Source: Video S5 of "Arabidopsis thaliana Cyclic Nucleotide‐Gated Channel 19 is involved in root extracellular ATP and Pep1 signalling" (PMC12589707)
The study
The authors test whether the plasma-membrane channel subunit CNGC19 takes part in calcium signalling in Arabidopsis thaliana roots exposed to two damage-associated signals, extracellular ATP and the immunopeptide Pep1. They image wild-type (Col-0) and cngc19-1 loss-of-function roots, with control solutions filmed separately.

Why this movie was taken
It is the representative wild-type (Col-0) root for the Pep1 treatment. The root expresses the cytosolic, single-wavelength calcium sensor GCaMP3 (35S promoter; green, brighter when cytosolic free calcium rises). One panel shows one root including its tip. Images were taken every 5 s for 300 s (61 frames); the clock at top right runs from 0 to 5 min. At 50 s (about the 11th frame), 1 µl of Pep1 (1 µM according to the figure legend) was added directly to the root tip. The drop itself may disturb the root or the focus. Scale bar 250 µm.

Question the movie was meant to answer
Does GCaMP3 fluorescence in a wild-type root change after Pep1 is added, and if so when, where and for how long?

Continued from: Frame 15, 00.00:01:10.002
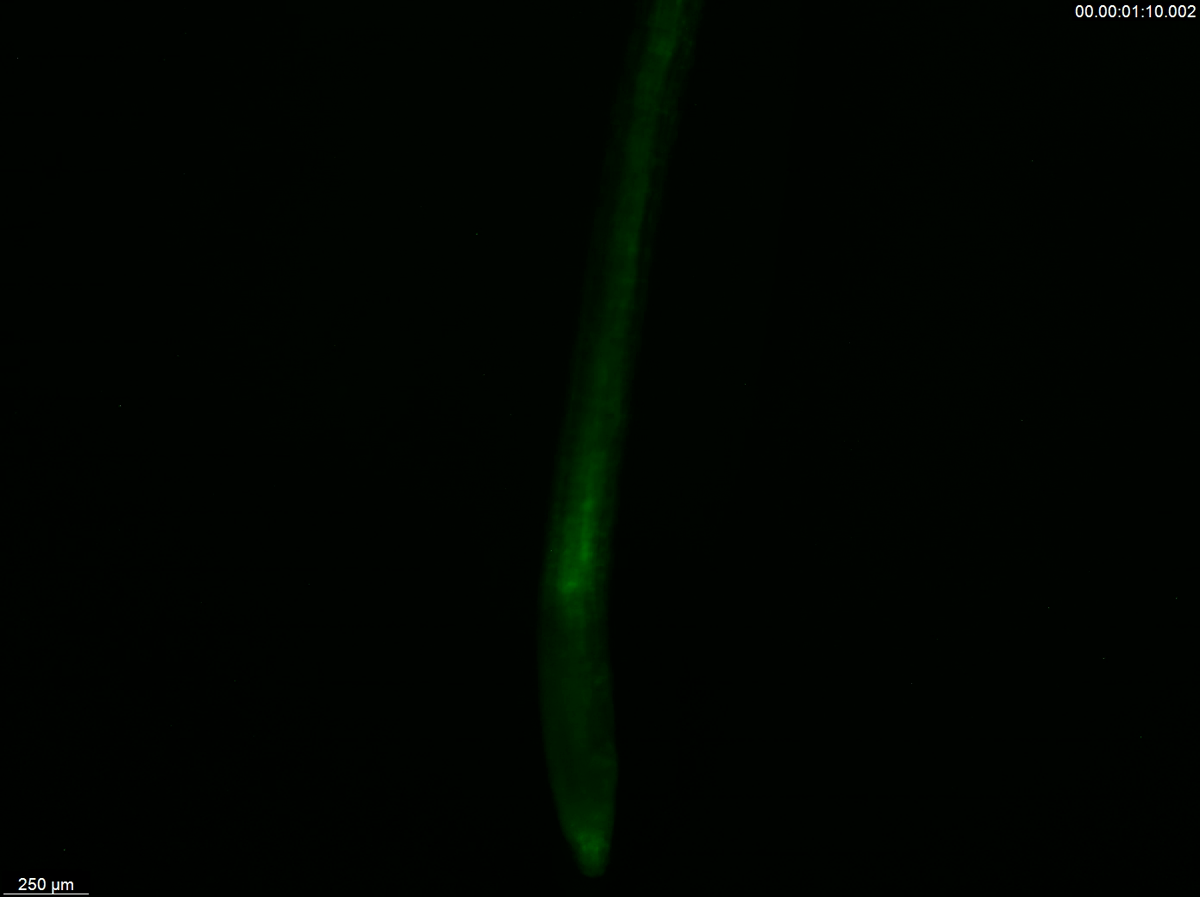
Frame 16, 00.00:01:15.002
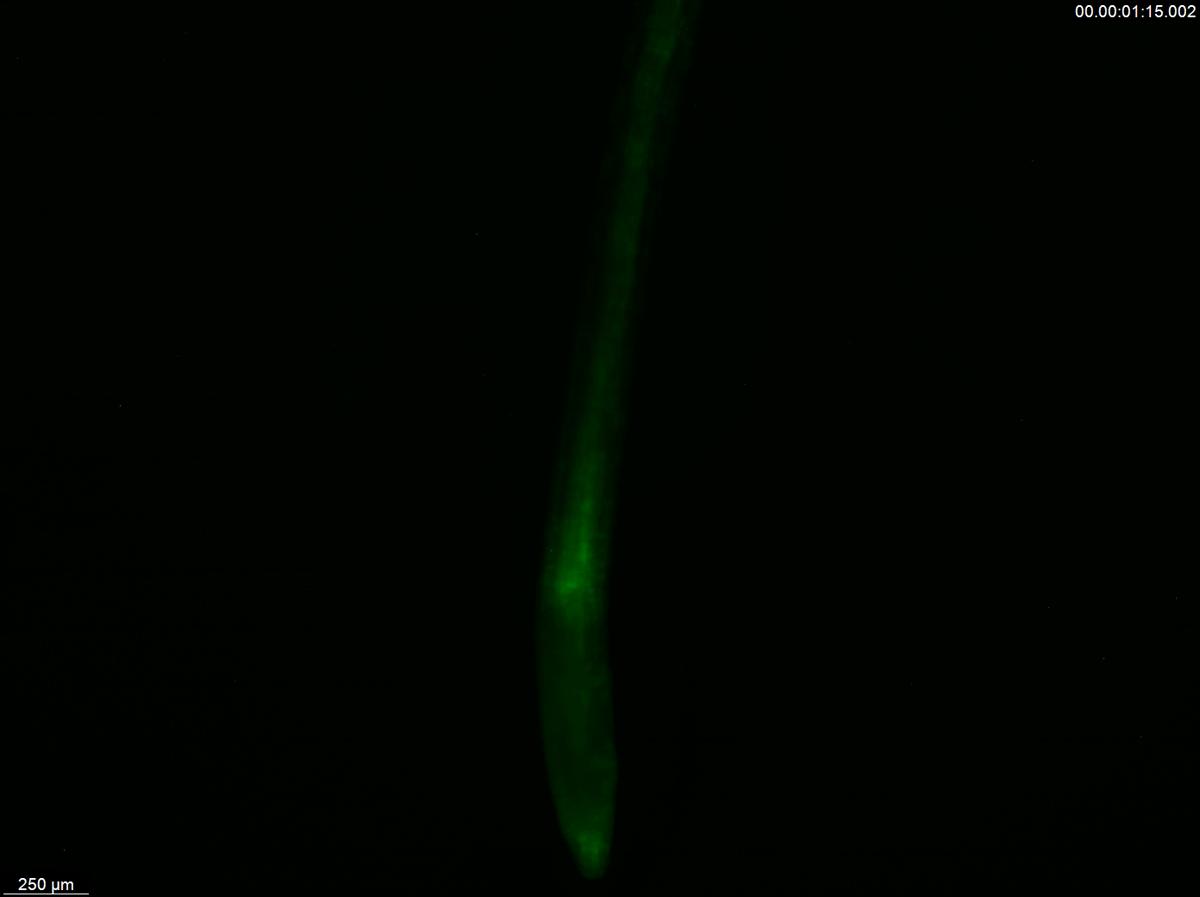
Calcium keeps falling in the older root while it goes on rising in the young elongated cells about 0.85 mm behind the tip, 25 s after the drop. Shootward, GCaMP3 dims another step and the outer files fade into a weak halo, so removal still outpaces entry there. The central files at the tipward end gain about another fifth, so their channels are probably still admitting calcium faster than it is cleared.

The tipward edge is also softening. Faint GCaMP3 signal now reaches some tens of micrometres farther into the central files on the tip side, while the brightest spot stays put. The response is creeping into younger cells, by slow cell-to-cell spread or because those cells respond later to the same stimulus.

The cap stays raised with little change, and most of the meristem between remains dim, so the two sites have not joined.

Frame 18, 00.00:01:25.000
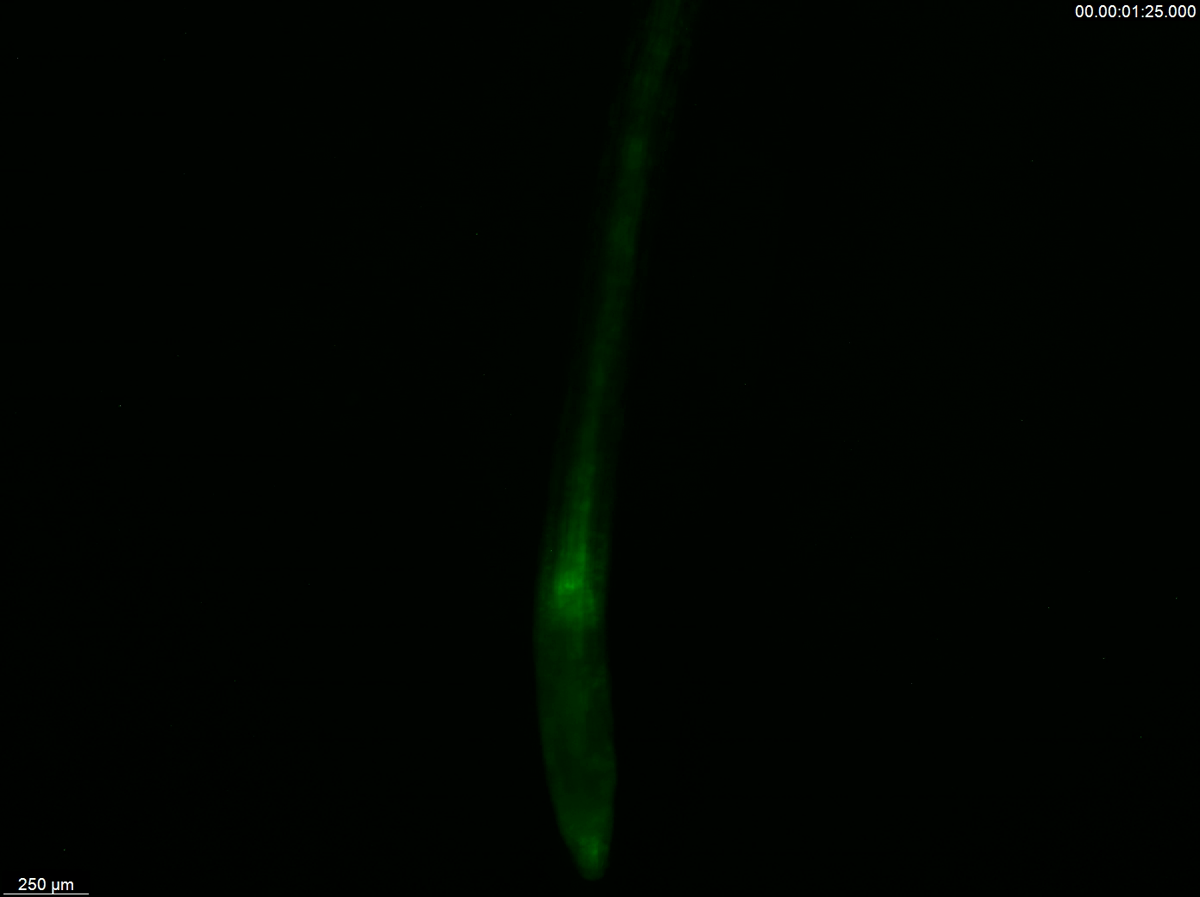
Calcium is now rising in slightly younger cells, just tipward of the earlier bright spot, while the older root reaches the end of its decline. Between 75 and 85 s GCaMP3 strengthens across a band about 100 µm long, ending roughly 0.75 mm behind the tip, and spreads sideways into neighbouring files. The band fills in gradually where there was only faint signal, and its leading edge moves only a few micrometres per second, which argues against a fast travelling wave.

These cells, probably those beginning rapid elongation, may respond later to the same stimulus as Pep1 reaches them through the wall, or may be recruited by their neighbours. Entry lasting 35 s after the drop fits ongoing receptor signalling better than a brief touch, but does not prove it.

Farther shootward, the older root is dimmest at about 80 s and has turned up slightly by 85 s, so calcium entry may be resuming there. The cap cluster holds its brightness. The meristem gains roughly 15%, a slight change that could be the start of a response.

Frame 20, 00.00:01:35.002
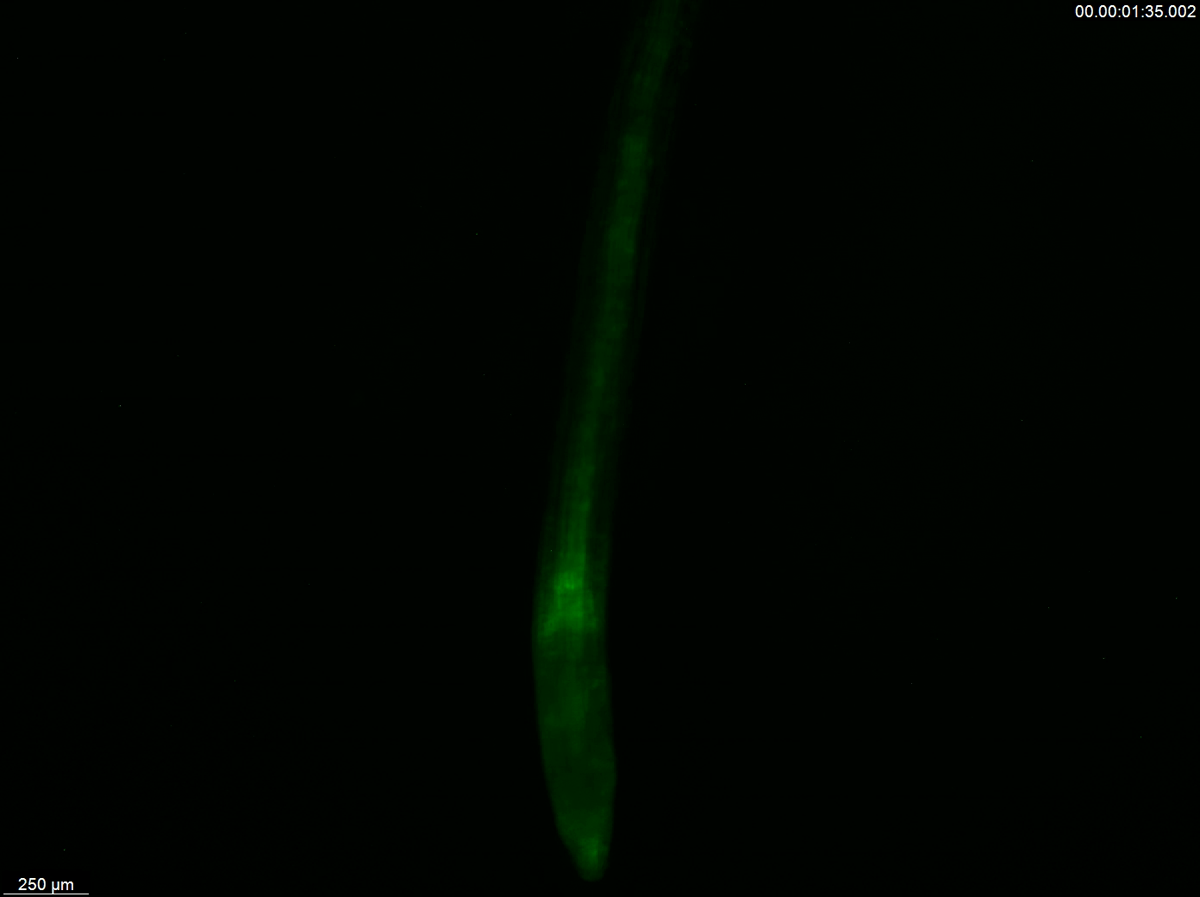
Calcium rises a second time along the older root while entry also recruits outer cells beside the active files of the young elongating zone. From 85 to 95 s GCaMP3 gains about 40-50% across more than a millimetre of older root, in central files and flanks alike. The light summed across the root's width grows with little widening, so refocusing is a poor explanation. These cells had just cleared most of their first transient, and so had already regained the ability to admit calcium. A spreading supply of Pep1 or a signal arriving from the responding zone could re-excite them; touch, already 40 s past, fits less well.

In the young elongating zone the bright band widens to reach one flank, while its former bright spot dims slightly and cells just tipward brighten. The peak is thus passing to younger cells. The tipward edge creeps some 20-30 µm, to about 0.7 mm behind the tip, and becomes sharp and stepped between files, as expected if whole cells switch on separately.

The meristem beyond that edge is also starting to respond, by roughly a quarter about 0.5 mm behind the tip. The cap cluster stays raised.

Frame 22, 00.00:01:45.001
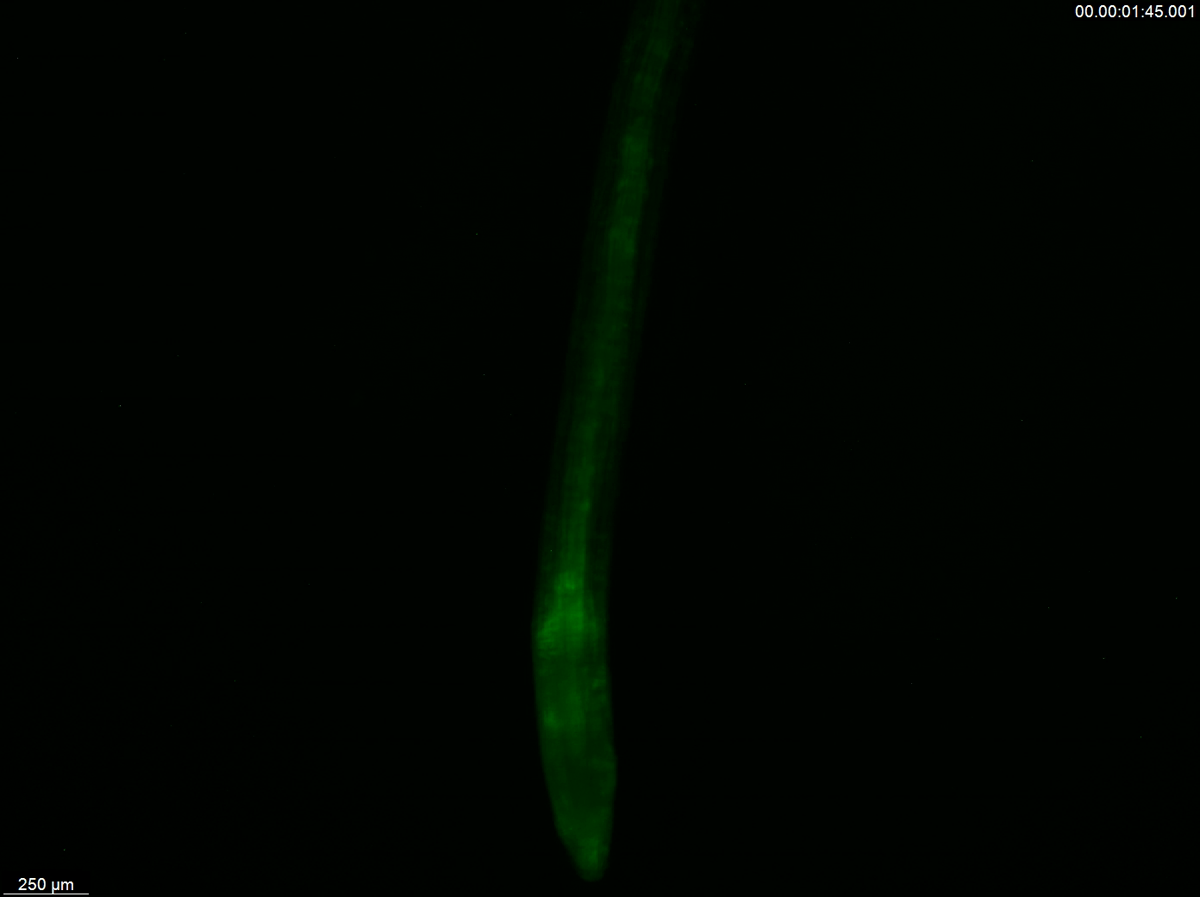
Calcium is now rising clearly in the meristem, about 55 s after Pep1 was added, while the second rise in the older root nears its peak. GCaMP3 gains about a third around 0.5 mm behind the tip between 95 and 105 s, reaching to roughly 0.4 mm. It appears as lengthwise streaks plus a small bright patch on one flank, ahead of the main band, so cells are being recruited unevenly rather than by one smooth front. The sharp edge of the band is therefore not a limit of competence: younger cells can respond, but later.

Slow peptide entry, perhaps delayed by the lateral root cap, or signalling from active neighbours could explain the lag. Such a late onset is hard to attribute to the drop's touch alone and favours Pep1, pending the control.

The older root brightens a further 15% or so, to about three quarters of its first peak, so distant elongated tissue is active at the same time as the meristem. The original central spot dims as the outer flank beside the band brightens, so that peak keeps moving outward and tipward. The cap cluster loses only a little of its gain.

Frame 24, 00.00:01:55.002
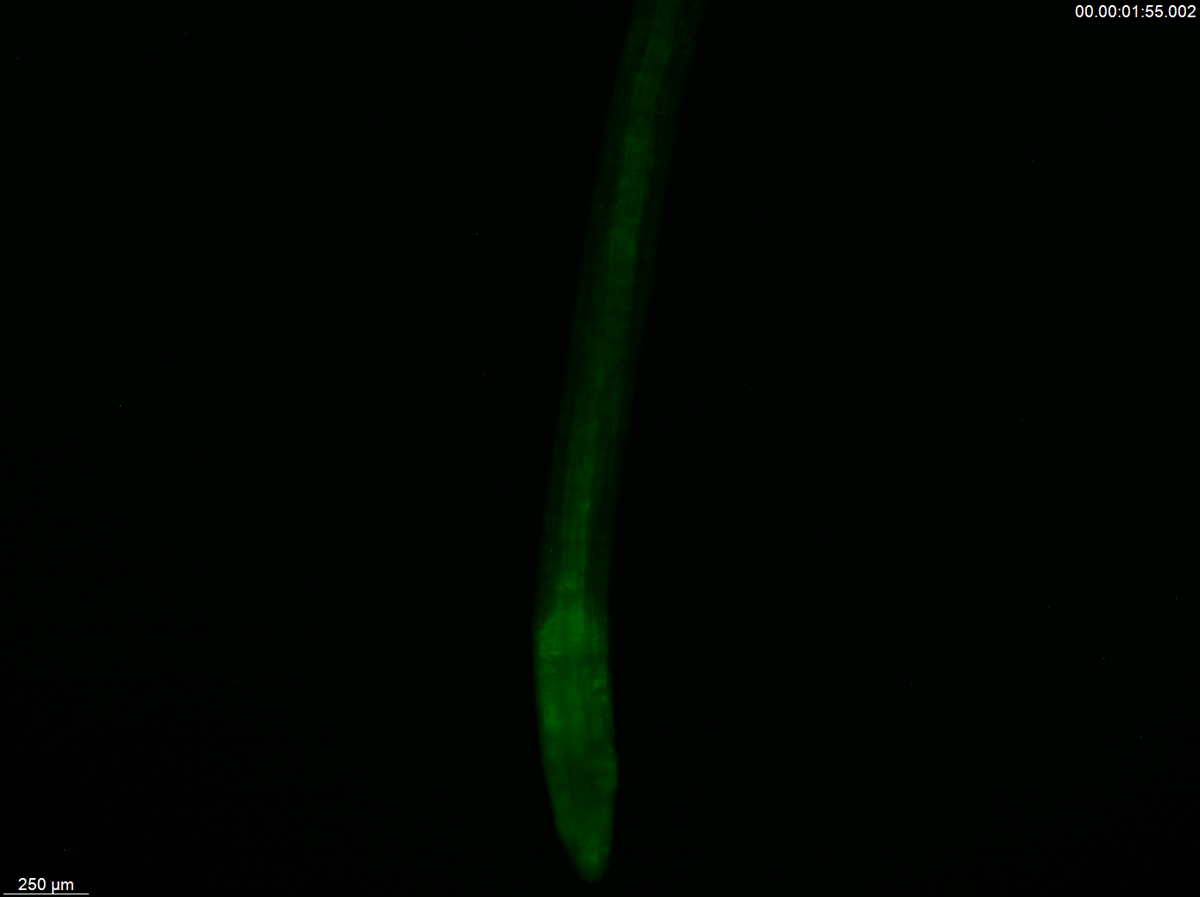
The meristem is now joining the calcium response in bulk, 65 s after the drop, while the young elongated cells that led it recover. Between 105 and 115 s, GCaMP3 strengthens from about 0.7 to 0.4 mm behind the tip. The flank patch brightens first, then blends in as its neighbours catch up, and a few cells on the opposite flank also rise. The original central spot, about 0.85 mm back, fades further, so the peak keeps shifting to younger cells.

The tipward limit advances less than cells behind it fill in. Scattered early responders followed by neighbours would suit cell-to-cell recruitment, but also differing sensitivity or peptide access. The distal meristem remains dim despite lying closest to the application site, so distance from the drop alone does not set the order. Regional competence is plausible: in other work Pep1 triggers its strongest callose deposition in the elongation zone (PMC9176251), and the promoter of its signalling kinase BIK1 is active in the vascular tissue of the elongating and mature root but not in the resting meristem (PMC7369728).

The older root sits at the crest of its second rise, and the cap changes little.

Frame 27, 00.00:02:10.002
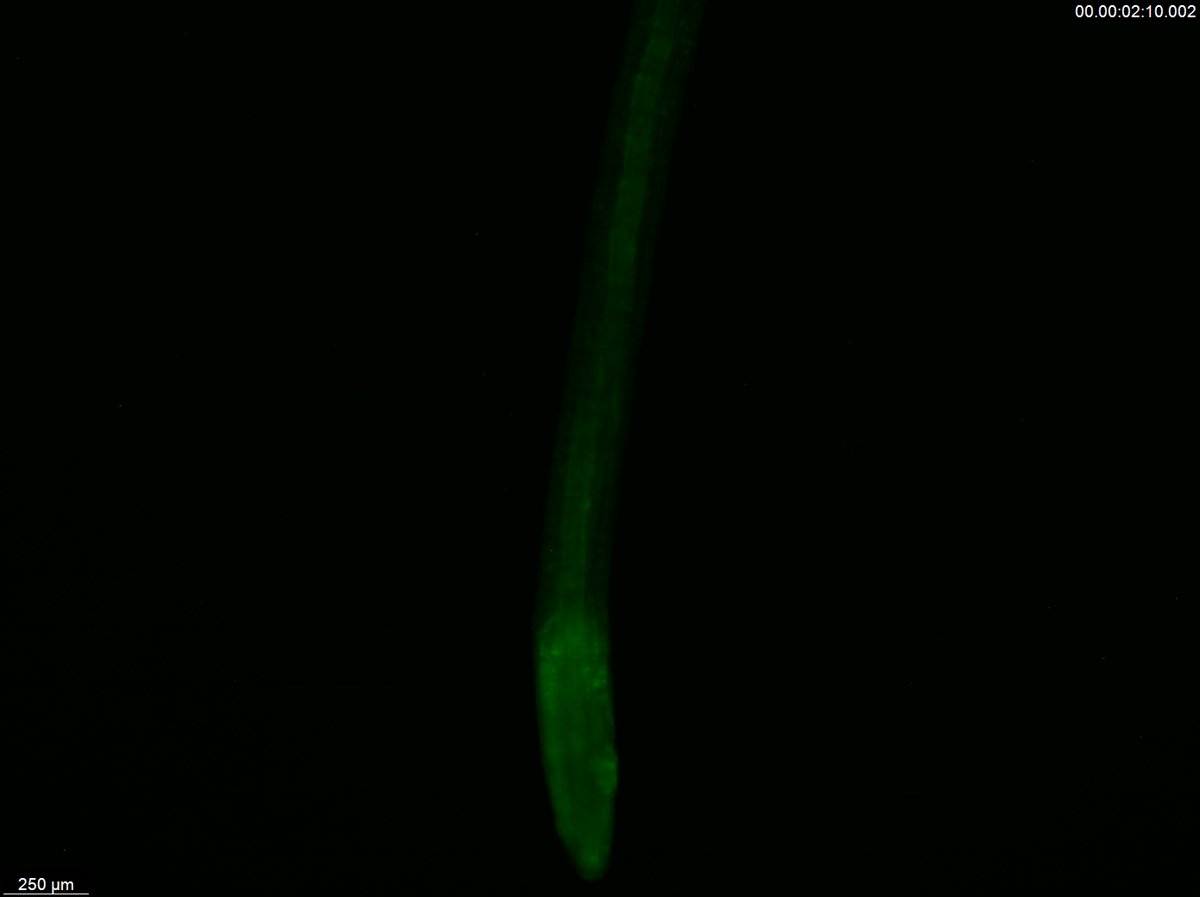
Calcium is now rising in the distal meristem, about 80 s after the drop, while the cells that responded first largely recover. GCaMP3 strengthens toward the tip, most clearly along one flank, and the limit of the response moves from about 0.4 to 0.25 mm behind the apex over 15 s. The distal meristem was therefore late rather than unresponsive. The small bulge brightens too, more than doubling from its level before 90 s, so its probable lateral root cap cells are alive and responding.

The original central spot, 0.85 mm back, has almost vanished, roughly 70 s after its rise began, and the band just tipward is fading too. The order is not strictly tipward, however: tissue around the early flank patch, 0.4-0.5 mm back, is already past its peak, while cells shootward of it, at 0.6-0.7 mm, are still near theirs. Progress of around 10 µm per second is far slower than one reported salt wave (about 400 µm per second) but within the 4-14 µm per second measured for osmotic and salt responses in other roots (PMC9871814), suiting slow recruitment or graded sensitivity to Pep1.

Small bright spots persist in outer cells near the transition to elongation, suggesting uneven clearance. The older root has begun to recover from its second rise, losing about 15%.

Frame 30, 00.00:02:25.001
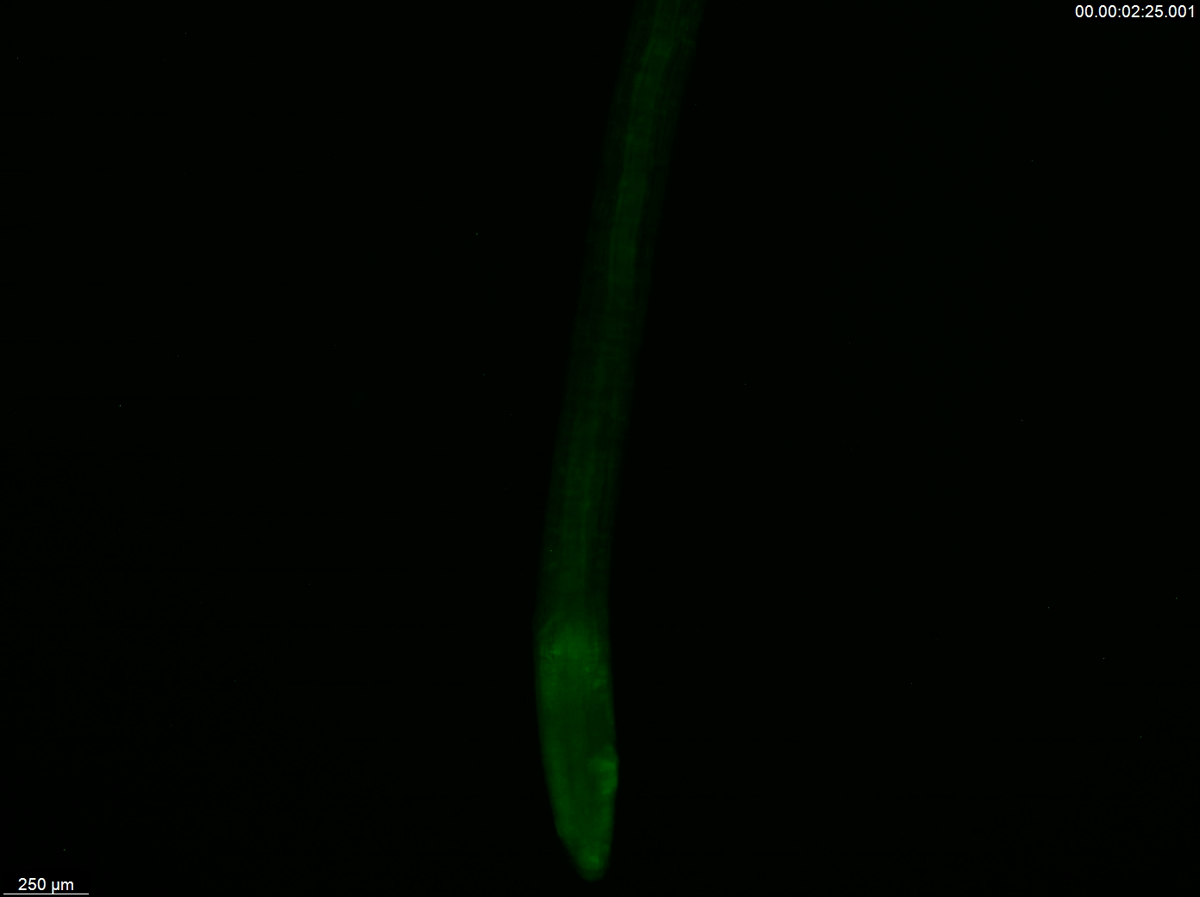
Calcium removal now outpaces entry through most of the meristem, 80-95 s after the drop, and no new region lights up. GCaMP3 fades between about 0.7 and 0.4 mm behind the tip, most clearly along the flank that had been brightest, leaving a more even glow. The small bright spots in outer cells near the transition to elongation also fade, so those cells are clearing their calcium late rather than holding it permanently.

The bulge holds its signal, and the flank leading from it to the apex and the cap brighten slightly, so the outer tissue near the tip is still gaining calcium while the meristem loses it. That opposite behaviour favours pumps and exchangers restoring calcium zone by zone over a uniform focus loss or bleaching. Entry in the meristem may be waning as Pep1 receptors or channels desensitise, but GCaMP3 shows only the net balance.

The meristem still outshines the older root, partly because of its dense cytoplasm, so recovery is probably incomplete. The older root loses about another fifth as its second rise subsides.

